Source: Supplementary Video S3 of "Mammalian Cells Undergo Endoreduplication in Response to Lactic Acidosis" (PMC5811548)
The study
The authors expose human cell lines to acidic culture media, with or without 25 mM lactic acid, to mimic the tumour microenvironment, and examine chromosome number and cell cycle progression.

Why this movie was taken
It is part of the live imaging of cell cycle progression during continuous lactic acidosis; the frames are labelled "Lactic Acid pH6.4". The cells are DLD-1 human colorectal carcinoma cells expressing the FUCCI reporters mCherry-hCdt1(30/120) and mAG-hGeminin(1/110). Nuclei are red in G1, yellow in S phase (both reporters) and green in G2/M. Single panel: phase contrast (grey) with red and green fluorescence overlaid, 20x lens. A white arrowhead in the first frame marks a cell to follow. Images were acquired every 5 min. The clock is hh:mm from the start of the video; the last frame reads 09:50, which does not fit about 420 distinct frames at 5 min, so it may have wrapped past 24 h (unsure). No scale bar is visible in the frames shown.

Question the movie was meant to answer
How does the marked cell progress through the cell cycle in acidic medium with lactic acid, judged by its FUCCI colour and its shape?

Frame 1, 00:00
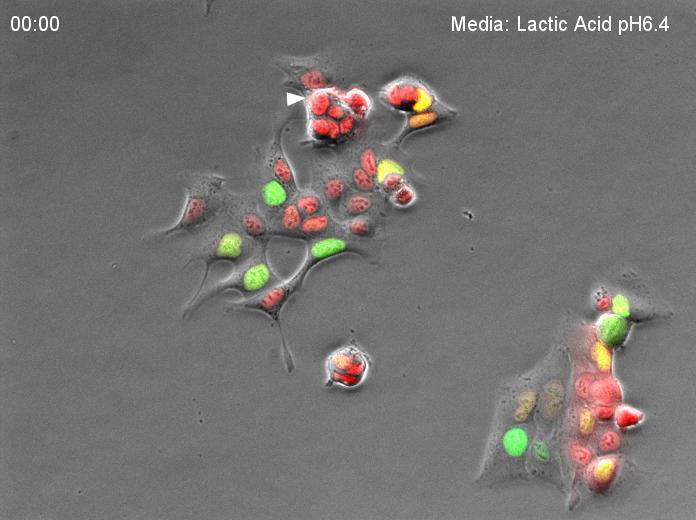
These DLD-1 colon carcinoma cells report their cell cycle position through two protein fragments destroyed at opposite times. The hCdt1 fragment builds up in G1 and is degraded by SCF-Skp2 once replication begins, while the geminin fragment accumulates from S phase until APC/C destroys it in late mitosis and throughout G1. Normally a geminin-positive cell rounds up, loses geminin as it divides, and leaves two hCdt1-positive daughters. The experiment asks whether that coupling survives at pH 6.4 with lactic acid, which can carry protons into cells and probably strains their metabolism and pH control. Geminin loss and hCdt1 return without rounding or division would mean a cell had skipped mitosis, and so kept its doubled DNA.

The population is cycling asynchronously: most nuclei carry hCdt1 alone (G1), several carry both reporters (S), and a few spread cells carry mainly geminin (G2/M). The arrowhead points to an hCdt1-positive nucleus at the edge of a compact, raised clump, so the marked cell appears to be in G1, though crowding obscures the cell borders. Several rounded, phase-bright cells also hold hCdt1, so their rounding is probably weak attachment, piling or stress rather than mitosis. I see no clear division yet.

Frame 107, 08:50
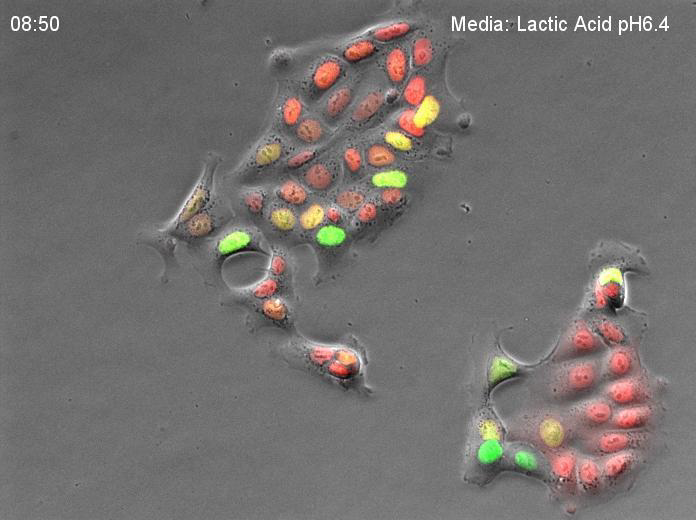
Cells that were already in mitosis or late G2 complete division in this medium. In the smaller colony the large, diffusely geminin-positive cell shows a plate-like band at 00:30-00:40 and splits by 01:00; a double-positive neighbour rounds and divides by 01:10, and another probably does by about 01:50. In the upper group two flat geminin-positive cells spread geminin through the cell body at 00:40 and 01:20, as expected at nuclear envelope breakdown, then bleb and stretch, leaving small hCdt1-positive nuclei in pairs by 02:20 and 03:20. Geminin loss is thus still coupled to mitosis here. Some of these cells divided with hCdt1 still present, so a double-positive nucleus need not be in S phase. I see no later division.

The marked cell's clump flattens within about 1.5 h and merges into the sheet. The arrowhead follows its nucleus to about 04:00 near the sheet's upper edge, and it stays traceable: hCdt1 alone, with a first trace of geminin from about 07:00. Geminin also builds up in several neighbours, as expected when APC/C-Cdh1 shuts off at S-phase entry. In the smaller colony a flat geminin-positive cell persists, perhaps a slow G2.

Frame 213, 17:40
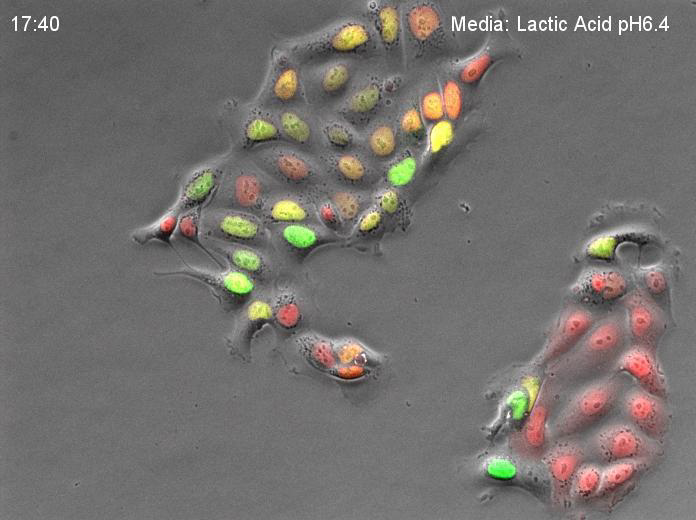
The upper sheet is advancing slowly through S phase without completing cell cycles. Most of its nuclei gain geminin over hours while keeping hCdt1, so APC/C-Cdh1 is probably switching off while Skp2-dependent hCdt1 removal lags. Double-positive cells divided earlier, so this state may extend into G2. The marked cell takes part: its geminin climbs steadily until it roughly matches hCdt1 by 17:40, in one flat nucleus at the sheet's upper edge.

Entry into mitosis looks blocked. Three strongly geminin-positive cells of this sheet stay flat for nearly nine hours, and I see no clear division, which suggests a prolonged G2, perhaps through a checkpoint or metabolic stress.

In the other colony most cells remain in G1, but one spread, double-positive cell gradually loses geminin and appears hCdt1-positive by 17:40. A flat geminin-positive neighbour also fades until its signal is gone by 16:10, with no daughters visible. Slow loss without rounding fits premature APC/C-Cdh1 reactivation and mitotic skipping better than division; reduced geminin synthesis is an alternative. A few weakly double-positive nuclei in the upper sheet also drift back toward hCdt1.

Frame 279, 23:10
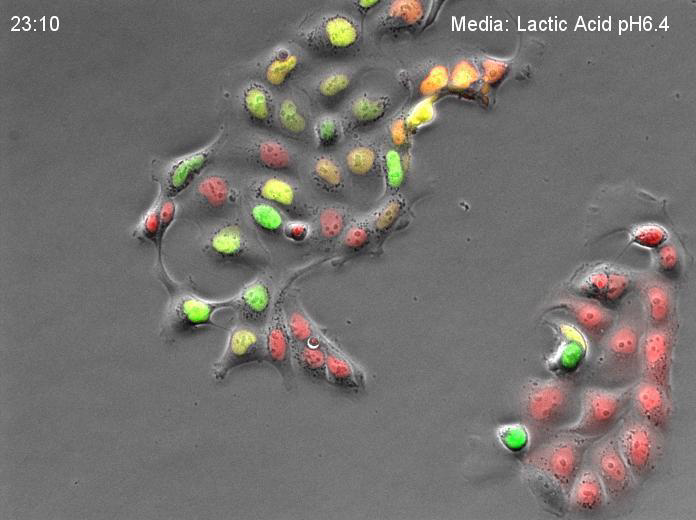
Geminin is now being lost from several flat cells that never divide, which strengthens the case for mitotic skipping. The clearest is the double-positive cell at the tip of the smaller colony. It shifts steadily to hCdt1 alone between 17:40 and about 21:20, still with one nucleus, and becomes compact only toward the end. Cells along the upper sheet's lower edge and in the trailing cluster follow, again without visible division. Premature APC/C-Cdh1 activation probably destroys geminin and lets hCdt1 dominate; how much DNA they had replicated is unknown.

The response is uneven. The marked cell goes the other way: its geminin rises past hCdt1 and levels off from about 21:00, hCdt1 having fallen only partly, while it stays flat with one nucleus in an S/G2-like state. Strongly geminin-positive cells in the sheet remain flat, and a small central cell loses hCdt1 while keeping geminin, so it is still advancing. The smaller colony's isolated geminin-positive cell retracts and rounds, but its compact signal gives no evidence of mitosis.

At the sheet's right edge, one double-positive cell contracts around 22:20 as both reporters spread through its body, suggesting nuclear envelope breakdown or rupture, perhaps abortive mitosis or injury.

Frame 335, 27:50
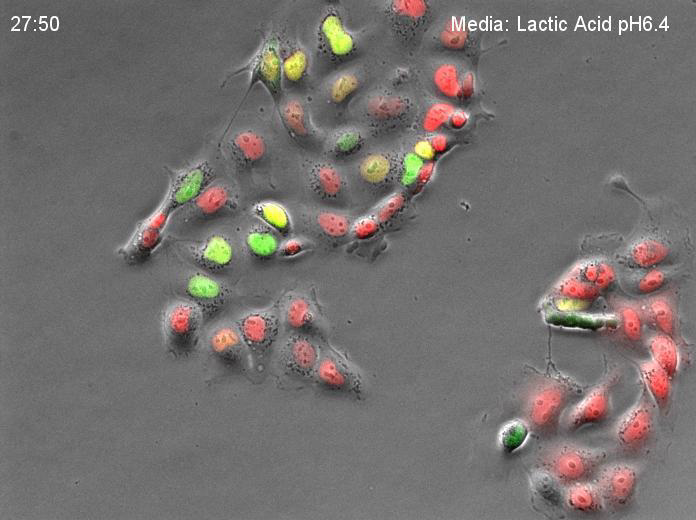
The cells are resetting toward a G1-like state, and one now does so quickly enough to suggest regulated proteolysis. At the left of the trailing cluster, a strongly geminin-positive cell contracts around 25:30, then loses geminin and carries mainly hCdt1 by 27:00. It respreads with one visible nucleus, so APC/C-Cdh1 probably reactivated without division; the contraction leaves abortive mitosis possible. Several flat nuclei in the sheet lose geminin more slowly and keep hCdt1, extending the skipping pattern.

The right edge differs. The contracted cell with both reporters through its body rounds, then loses geminin between 24:00 and 24:40, and several small hCdt1-positive bodies remain there. This favours mitotic exit, perhaps with abnormal division, over the simple injury I suggested, but crowding hides lineage and fragmentation is possible.

Three geminin-positive cells in the sheet's lower part remain flat, still consistent with delayed G2. The marked cell holds the same kind of plateau at the sheet's top, strongly geminin-positive with residual hCdt1, flat and undivided. Geminin dims in the smaller colony's isolated round cell without hCdt1 returning, perhaps reflecting failing health.

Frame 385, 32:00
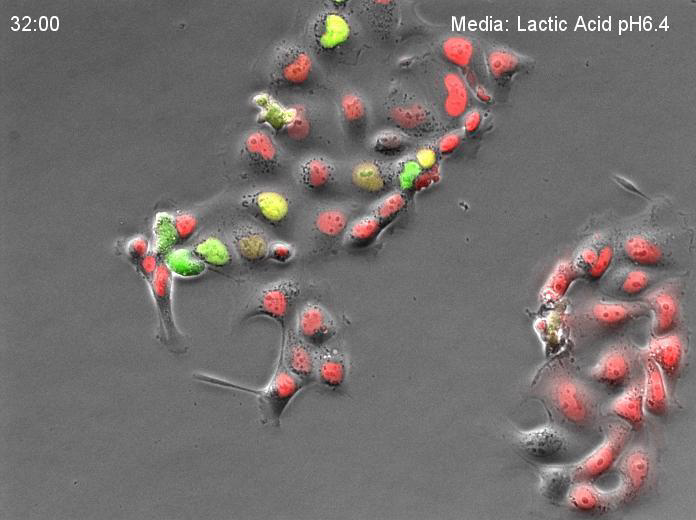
The geminin-positive cells now split between two fates: skipping mitosis, or attempting it and faring badly. Of the three flat cells in the sheet's lower part, the one nearest the middle loses geminin from about 30:40 and shows faint hCdt1 by 32:00, still flat with one nucleus. Loss within about two hours suggests APC/C-Cdh1 activation without division. The leftmost does the opposite: geminin floods its cytoplasm at 31:20 and the cell rounds by 32:00, so its nuclear envelope has probably broken down at mitotic entry. The block on entry I proposed is therefore incomplete.

Two cells on the sheet's outer margin also spread their reporters, contract and bleb for roughly three hours or more without visible division, suggesting mitotic arrest or death. The smaller colony's contracted double-positive cell becomes ragged, probably dying.

The marked cell joins neither fate yet: it stays flat, strongly geminin-positive and undivided. Several double-positive nuclei around it revert to hCdt1, and the central geminin-positive cell I called advancing loses geminin undivided. The smaller colony's round cell respreads nearly reporter-free, weakening my failing-health reading.

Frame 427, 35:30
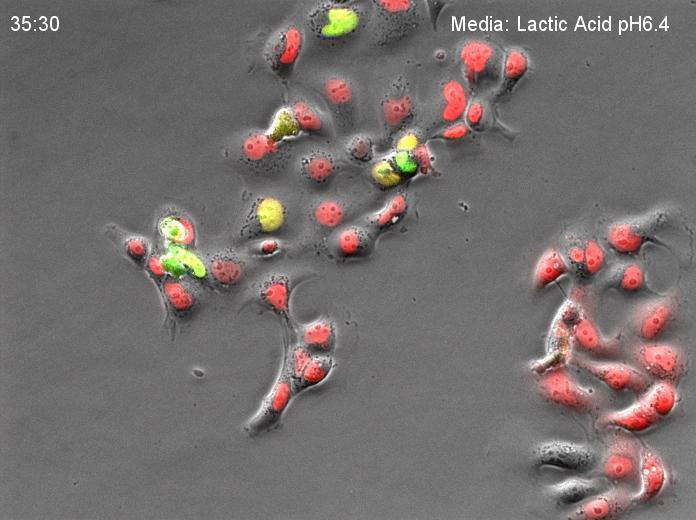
Mitotic skipping and failed contraction are now playing out side by side. In the sheet's lower part, the flat cell nearest the middle finishes its reset: residual geminin vanishes by about 33:10 and hCdt1 strengthens in one undivided nucleus, as expected if APC/C-Cdh1 stays active and its G2 state collapses into a G1-like one.

Its leftmost neighbour keeps geminin through its contracted body for over three hours, and the adjoining geminin-positive cell is drawn into the same irregular mass by 33:40. Retained geminin means little effective APC/C activity, fitting mitotic arrest, but their bending, elongating shapes are unlike a steadily round mitotic cell. Nuclear leakage in a failing cell now rivals the mitotic entry I proposed. The double-positive cell on the outer margin likewise changes shape without dividing.

The smaller colony's ragged cell elongates and persists, so death is unproven. A flat double-positive cell in the sheet and the marked cell at its top hold their state, so skipping is not synchronous; the marked cell's nucleus becomes indented but stays single.

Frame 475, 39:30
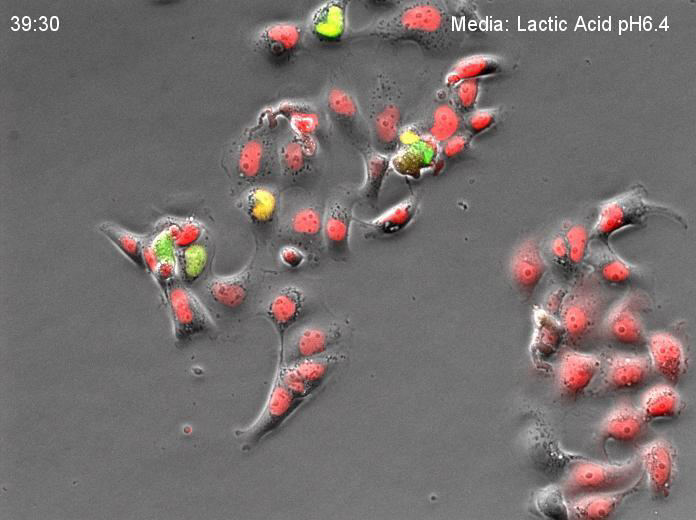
The sheet's contracted cells are now leaving their mitosis-like state without a clean division. On the outer margin, the cell with both reporters through its body stretches, then loses geminin around 38:10-38:50. By 39:30 it is a blebbed, ragged strand beside refractile hCdt1-positive pieces. Late APC/C activation after failed mitosis could explain this, but fragmentation suggests death, with geminin simply leaking or degrading.

The central cluster shows a fresh case. A double-positive nucleus spreads its reporters through the cell body by 37:30, and the cell rounds by 38:10 and blebs without dividing. Its nuclear envelope has probably broken down, though hCdt1 remains.

In the sheet's lower left, the upper contracted cell loses geminin by about 36:50. Two weaker geminin-positive nuclei re-emerge flat beside it, so I overstated the failure of its neighbour: it was crowded, not clearly leaking. The smaller colony's ragged cell fades and shrivels, now probably dying. Other cells hold hCdt1. The marked cell narrows and its nucleus compacts from about 38:30, but both reporters stay inside it, so this is not mitotic entry.

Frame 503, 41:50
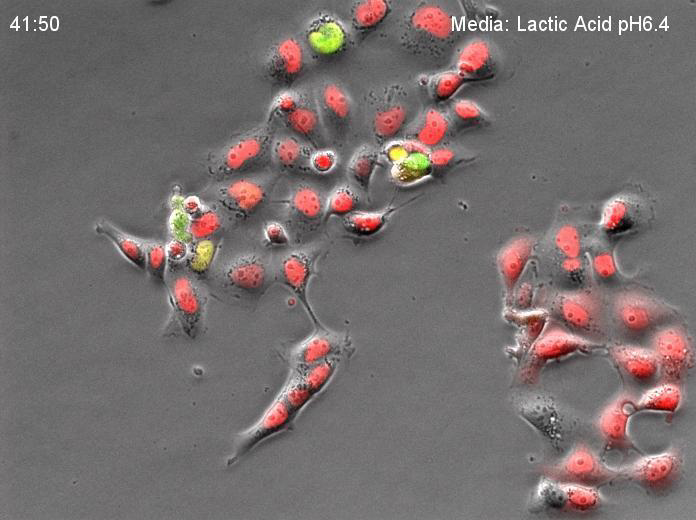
The sheet gives its clearest mitotic skip yet. The flat double-positive cell I described as holding its state loses geminin steadily from about 40:00 and carries mostly hCdt1 by 41:50, without rounding and with one undivided nucleus. Loss over about two hours fits APC/C-Cdh1 switching on in an interphase cell, although falling geminin synthesis could add to it.

On the outer margin, the ragged strand I read as probable death resolves instead. By 40:40 it has separated into hCdt1-positive bodies: one flattens around a nucleus, a small one attaches by thin processes, and another stays round and bright. Late mitotic exit with unequal or multipolar division now looks likelier, though crowding leaves fragmentation possible.

In the central cluster, the contracted cell keeps both reporters without dividing for over three hours, so arrest or failure continues. At the lower left, one geminin-positive cell elongates, beads and dims, probably failing, while its flat neighbour shifts slightly toward hCdt1. The marked cell's compacted nucleus spreads out again by 41:50, still strongly geminin-positive and single, so its compaction was a passing change of shape.

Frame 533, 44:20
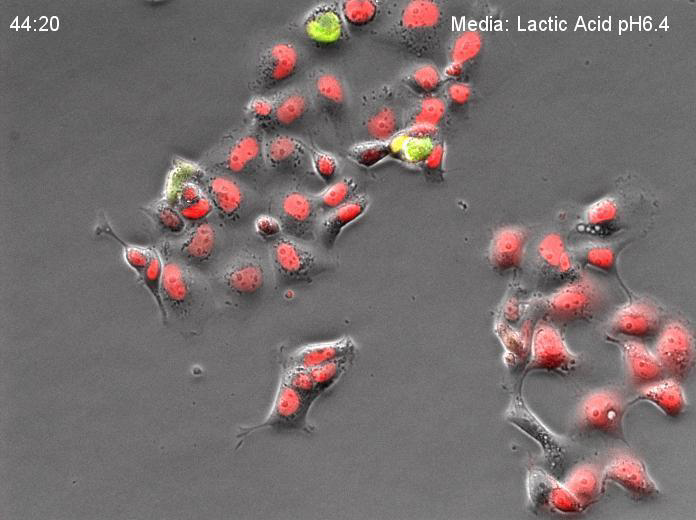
Another geminin-positive cell has slipped back to a G1-like state without mitosis. At the sheet's lower left, the flat neighbour that had begun shifting toward hCdt1 loses geminin steadily and carries only modest hCdt1 by 44:00-44:20, with one undivided nucleus and no rounding. The roughly two-hour course matches the previous skip, so APC/C-Cdh1 probably switched on in interphase here too.

The contracted cell above it was not simply failing, as I suggested: its beaded body consolidates by 43:00, then partly flattens by 44:20 while geminin persists but pales.

In mid-sheet, the round hCdt1-positive body left by the outer margin's ragged strand attaches and elongates without dividing, so that strand yielded at least one cell able to respread, which favours an abnormal division over death.

The central cluster stays contracted and retains geminin, but overlap hides whether the double-positive cell is losing hCdt1. The marked cell, still flat, keeps geminin as its strongest reporter. The trailing cluster's tether to the sheet breaks, yet its hCdt1-positive cells remain motile.

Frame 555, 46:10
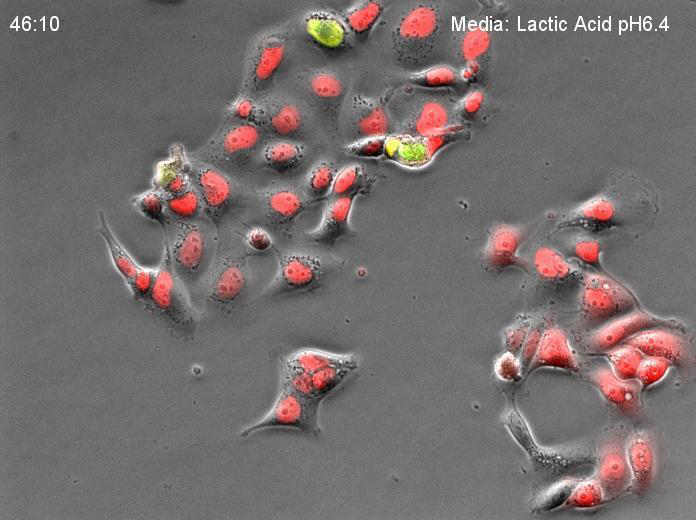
The population is now held largely in a G1-like state: nearly every nucleus carries hCdt1 alone, and none of these visibly gains geminin. Cells that skipped mitosis are therefore not promptly re-entering S phase. Low pH may be limiting growth signalling, or a p53-independent arrest may be acting (DLD-1 p53 is mutant), but the reporters cannot say which.

These cells remain active, with those at the smaller colony's outer side packing together, so the pause is not general death. On that colony's inner margin, however, the ragged, faintly labelled cell blebs from about 45:00 and shrinks into a refractile ball by 46:10, probably apoptosis.

The sheet's lower-left contracted cell blebs again with pale geminin, so the flattening I noted was not recovery. The central cluster keeps one double-positive and one geminin-positive body, arguing against hCdt1 loss there. In the marked cell geminin dims by about a third after 44:20, but hCdt1 dims in step, so this may reflect flattening or focus rather than proteolysis; its single nucleus has not divided.

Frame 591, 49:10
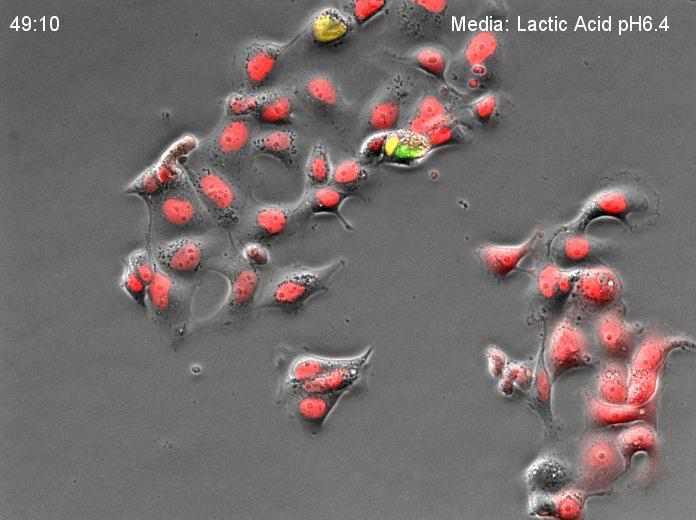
The marked cell now begins its reset. Geminin falls by about a quarter between 48:00 and 49:10 while hCdt1 holds level, so the balance tips to hCdt1 in a single cell that neither rounds nor divides. Because this nucleus never fully lost hCdt1, the shift reports geminin loss rather than hCdt1 recovery; APC/C-Cdh1 switching on in interphase is the likely cause, with reduced geminin synthesis as an alternative.

The contracted cells fare worse. The lower-left one loses its last geminin by about 48:40 while drawing into a refractile, beaded strand, so degradation in a dying cell is likelier than a reset. In the central cluster, geminin persists in a shrinking area beside granular blebs, undivided.

On the smaller colony's inner margin, the refractile ball breaks into blebbed pieces from 47:10, and a faint hCdt1 neighbour seems involved, strengthening apoptosis. A reporter-negative cell below loses its tether and retracts. Elsewhere hCdt1-only nuclei persist and gaps open in the sheet as cells pull apart.

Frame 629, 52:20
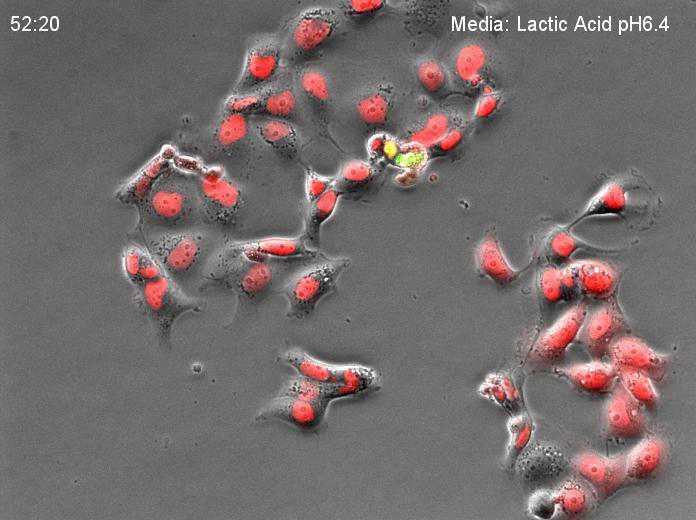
The marked cell completes a mitotic skip. Its remaining geminin fades through 50:00-51:00 and is gone by about 52:00, leaving hCdt1 alone in one flat nucleus, without rounding, envelope breakdown or division. hCdt1 stays nearly level meanwhile, so geminin destruction, probably by APC/C-Cdh1, makes the switch. Geminin had been present since about 07:00, some 45 h, and the nucleus now covers about a third more area than at 04:00-09:00, which fits retained, possibly doubled DNA, although flattening adds to it. In p53-competent RPE1 cells, DNA damage in G2 causes a p53/p21-driven collapse to a tetraploid G1 [PMC12316910]; DLD-1 p53 is mutant, so the trigger here probably differs.

Geminin now survives only in the central cluster. Its geminin-positive body extrudes blebs from about 51:20 and turns granular beside a still double-positive body, so this looks more like degeneration than regulated exit.

On the smaller colony's inner margin, the blebbed pieces regather into one attached, hCdt1-containing mass, so I called fragmentation too firmly, though apoptosis remains likely. Elsewhere hCdt1-only cells rearrange around widening gaps, motile but showing no new geminin, so the G1-like hold continues.

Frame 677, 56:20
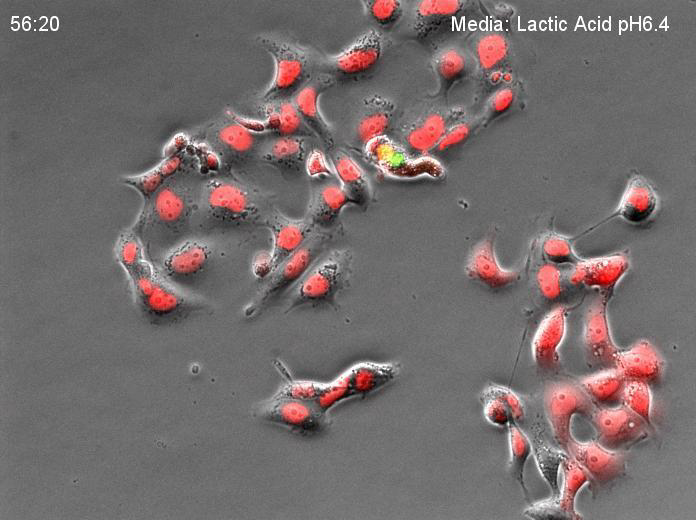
The G1-like hold continues: nuclei outside the central cluster keep hCdt1 and none visibly gains geminin, so the cells that skipped mitosis still show no sign of re-entering S phase. The marked cell is among them, with hCdt1 alone in one nucleus as it moves through the sheet. Cells remain motile, pulling in long tails and re-forming contacts across gaps.

The central cluster is degenerating further. A granular, weakly reporter-positive body protrudes from it through 55:40, then stretches into a refractile strand by 56:20. Geminin contracts into one compact patch, and the double-positive body shifts slightly toward hCdt1 from about 55:00. Without division or respreading, protein loss in failing cells is likelier than an APC/C-driven reset, though overlap limits this.

At the sheet's left, the body that rounds by 54:20 and then beads is probably the contracted cell that lost its geminin earlier, so its failure continues. The smaller colony's tethered cell also rounds, but it carries hCdt1 and no geminin, so contraction is not specific to failed mitosis and may reflect weakened adhesion. On that colony's inner margin, the blebbed mass partly respreads, weakening my apoptosis reading.

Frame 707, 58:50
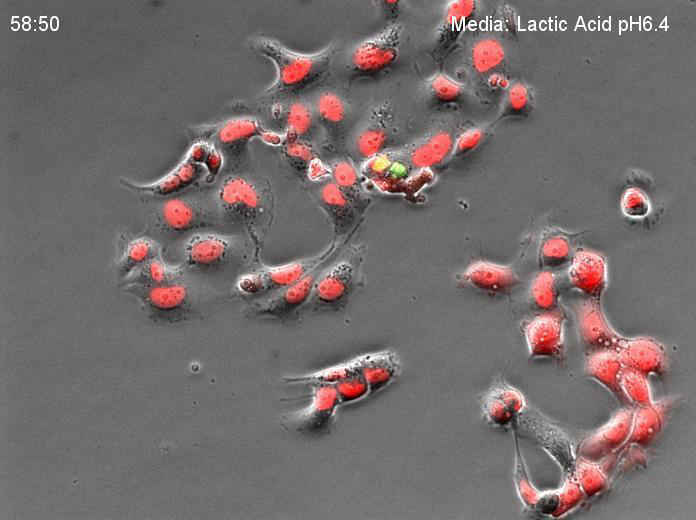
The G1-like hold persists: hCdt1 remains in almost every nucleus and none outside the central cluster visibly gains geminin, so no skipped cell, the marked one included, is seen starting another S phase.

The central cluster is less inert than I implied. Its granular strand shortens by 57:10, branches, and keeps bending and extending through 58:50, so its cortex is probably still contractile. Geminin stays in one compact patch, and the double-positive body keeps both reporters, so its apparent drift toward hCdt1 was not sustained. Neither body divides or resets, which leaves prolonged arrest with blebbing as likely as death.

Adhesion is weakening elsewhere without mitotic signs. The smaller colony's tethered cell loses its tether by 58:00 and shrinks into a refractile ball, still hCdt1-positive, perhaps dying. Two of its neighbours also contract, and a gap opens as the colony pulls apart. At the sheet's left, the beaded body and adjoining cell draw into one refractile strand. Flat cells, including the marked one, stay motile, and some stretch long processes across gaps.

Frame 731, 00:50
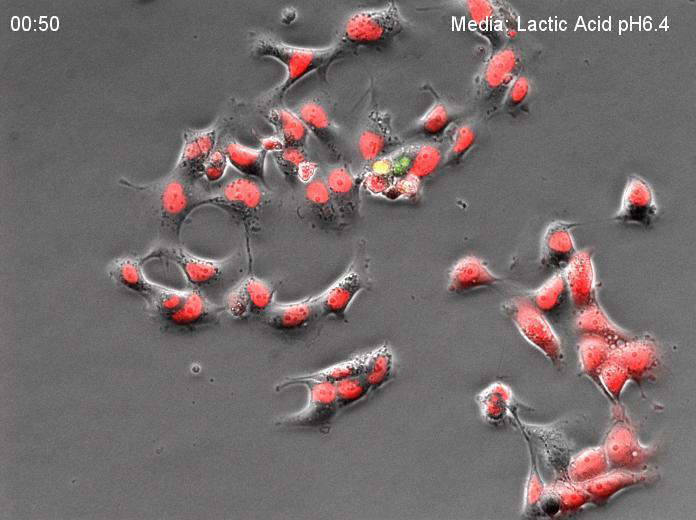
Several contracted G1-like cells are recovering adhesion rather than dying. The refractile strand at the sheet's left begins to unfold around 59:30 and respreads by 00:50 (60:50, as the clock wraps at 60 h), leaving one small body rounded beside it. The smaller colony's detached ball flattens onto a broad foot and appears linked to the colony again by a thin process. Both keep hCdt1, so these are probably shifts in adhesion and actomyosin tension.

That tension also remodels contacts: the sheet's long bridge breaks around 00:30, cell edges draw into smooth arcs around widening gaps, and the smaller colony thins to a narrow neck.

In the central cluster, the branched body retracts into a compact blebbing mass by 00:50. Geminin becomes irregular from 00:10, then dims in its compact patch, perhaps through nuclear deformation or breakdown; the double-positive neighbour persists. No other nucleus visibly gains geminin, so the hold continues. The marked cell keeps hCdt1 alone in one nucleus as it moves back to the sheet's top margin.

